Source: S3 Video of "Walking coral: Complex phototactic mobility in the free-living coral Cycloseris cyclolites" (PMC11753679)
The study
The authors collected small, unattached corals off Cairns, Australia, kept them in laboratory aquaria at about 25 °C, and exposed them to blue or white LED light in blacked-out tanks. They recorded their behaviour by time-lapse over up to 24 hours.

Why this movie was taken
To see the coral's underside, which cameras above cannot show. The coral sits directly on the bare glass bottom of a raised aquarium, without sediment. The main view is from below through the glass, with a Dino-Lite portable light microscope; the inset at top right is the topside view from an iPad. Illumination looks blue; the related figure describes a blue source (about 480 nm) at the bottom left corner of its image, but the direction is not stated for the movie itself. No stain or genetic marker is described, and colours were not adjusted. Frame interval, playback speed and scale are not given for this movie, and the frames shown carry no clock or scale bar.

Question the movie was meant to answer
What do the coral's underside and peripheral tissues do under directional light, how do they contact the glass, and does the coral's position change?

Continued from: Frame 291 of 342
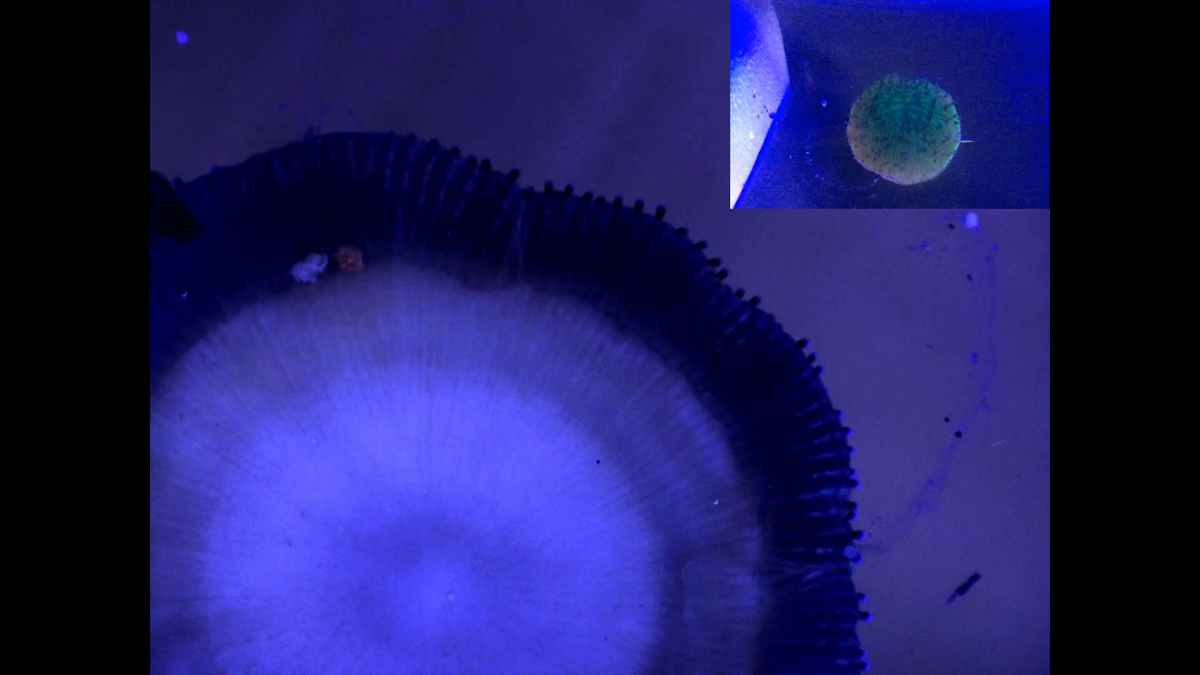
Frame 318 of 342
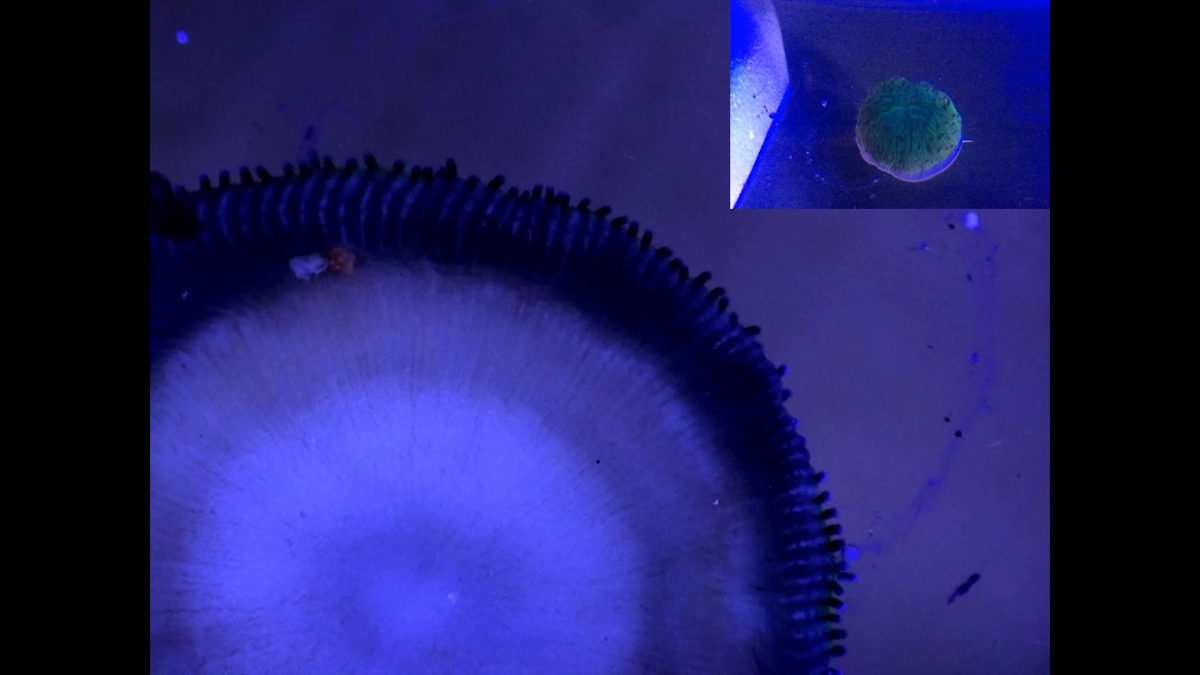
The coral recovers from its ninth stroke and keeps the ground it gained. Costal centre and rim settle about 2% further in the same direction early on, then hold their place against fixed specks, with no rebound.

The trailing margin first smooths out, losing its lobes, notch strands and nearly all its tentacle tips. Tentacles thus withdraw again just after the slide, refining the earlier view that withdrawal belongs only to preparation: marginal muscle probably contracts a second time to gather in the lagging skirt. Knobs then reappear quickly and lengthen more slowly into dark fingers, as pale streaks between the probable mesenteries become clearer and the costae blur. Relaxation and fluid refilling would explain this. The two loose particles barely move, so gathering the skirt does not carry them along.

Late in the interval, the topside disc abruptly draws in its trailing edge without advancing its front, its oral spots fade and a pale crescent appears at one edge. Because the topside view already showed the ninth slide and now runs ahead, this is probably the next beat arriving early, as a contraction rather than a slide. On the underside a tenth has not begun.

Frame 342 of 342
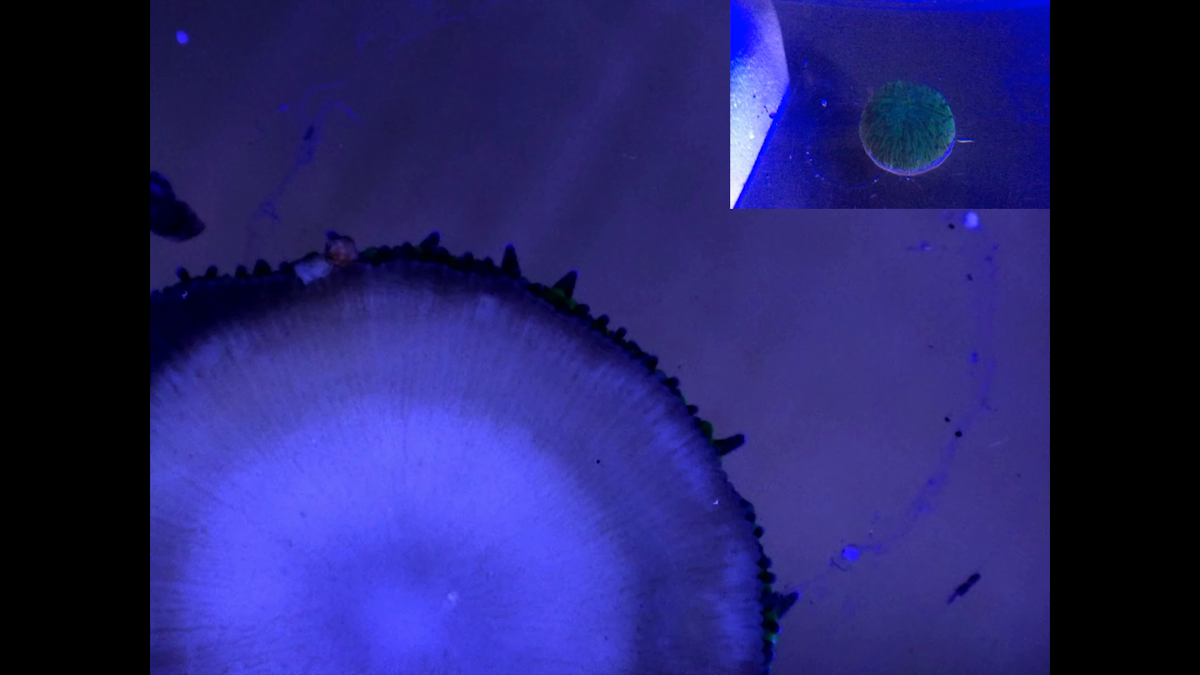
The coral draws its trailing skirt almost fully back to the skeletal rim instead of ballooning into a tenth stroke. Tentacles shorten to stubs first and the broad margin narrows quickly, then smooths into a thin band and creeps inward. Only at the end do tips re-emerge, mostly as short knobs with a few longer cones. Marginal muscle probably contracts and empties the skirt, with later relaxation refilling tentacles.

This starts about 30 frames after the ninth stroke, and early on the costal centre and aboral patches shift about 2% further in the same direction past fixed specks, then nearly hold. It may be a weak beat of the rhythm, with retraction dominating. The loose particles stay nearly put as the skirt edge draws back to them, so adhesion there is slight.

From above, the outline goes on shrinking and rounding, continuing the contraction that appeared there a few frames before the underside's. Both views thus end with a contracted polyp. Net travel is clear; movement toward light remains unconfirmed.

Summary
The coral moves a rigid skeleton with soft tissue. Water held in the gut cavity, shaped by muscle, probably inflates a marginal skirt, and contraction then appears to drag the disc; neither flow nor muscle is directly visible. Real time is unknown, so times are frame numbers; about a third of frames repeat the one before.

The polyp starts contracted (frame 1). A weak billow near frame 6 is followed by full strokes near frames 32, 59, 91, 126, 160, 198, 232, 259 and 291 and a weak, retracting beat near 320, a loose rhythm of roughly 26–38 frames. Each full stroke balloons the skirt quickly, with tentacles usually shortening; afterwards the skirt draws in partly or fully, and the tentacles re-extend (frames 88, 256).

The strokes through frame 91 produce no clear travel. From frame 126 the body steps in one direction: about 2% of disc width, then 3.5, 7, 9, 11 and finally 13% for the ninth stroke, counting the small slides that finish each stroke. Steps survive recovery, so travel is ratchet-like. By frame 342 the costal centre has moved about half a disc width past fixed specks, and the skirt has withdrawn to the rim.

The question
The movie answers partly. Position change is clear: frames 1, 160, 256 and 342 show the body advancing past fixed specks. The topside inset confirms it, with a net shift also about half a disc width and beats that match one for one. It trails the underside by about seven frames early on, coincides around frames 126–198 and leads by about eight at the end, so the two recordings run at slightly different speeds.

The tissue response is also clear: skirt inflation precedes or overlaps the slide, and recovery follows (frames 125–161, 195–198, 230–232, 257–260, 289–292). In a side-view movie of the species from the same study, tentacles likewise shorten as the tissue swells.

Contact is unresolved. The skirt spreads over the glass, the trailing edge lags, particles near the rim are carried partway and aboral patches sharpen during strokes, but grip, lift and the seat of force are not visible, and the leading flank leaves view. Background flow might also help move an unweighted coral; another movie of the study is described as currents carrying an inflated one. Travel heads toward the flank whose skirt is most brightly lit, but without a stated light direction or control, phototaxis is not shown.

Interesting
First, strokes become effective only gradually. This could mean recruitment of more muscle, better coordination or falling friction. The growth is clear (frames 32–292), its cause a guess. Recording many corals from first illumination, with muscle relaxants and different surfaces, could separate these.

Second, the rhythm persists through ineffective and effective strokes, with slow widening before several. A nerve-net pacemaker or a filling threshold could set it; in another cnidarian, Hydra, spontaneous body contractions are attributed to pacemakers and their frequency responds to light (PMC5698334). I am moderately confident of a loose rhythm in this one animal. Constant darkness, changed light intensity and electrical recording with pressure measurement would test it.

Third, a faint curved strand with attached specks lies outside the trailing margin in frame 342, and loose particles near the rim were carried partway. Mucus could lubricate or weakly attach the tissue. I am unsure, because part of the strand is already visible in frame 1. Labelled lectin on the glass and cleaned-glass controls could identify mucus, and force-sensing substrates could test its role.

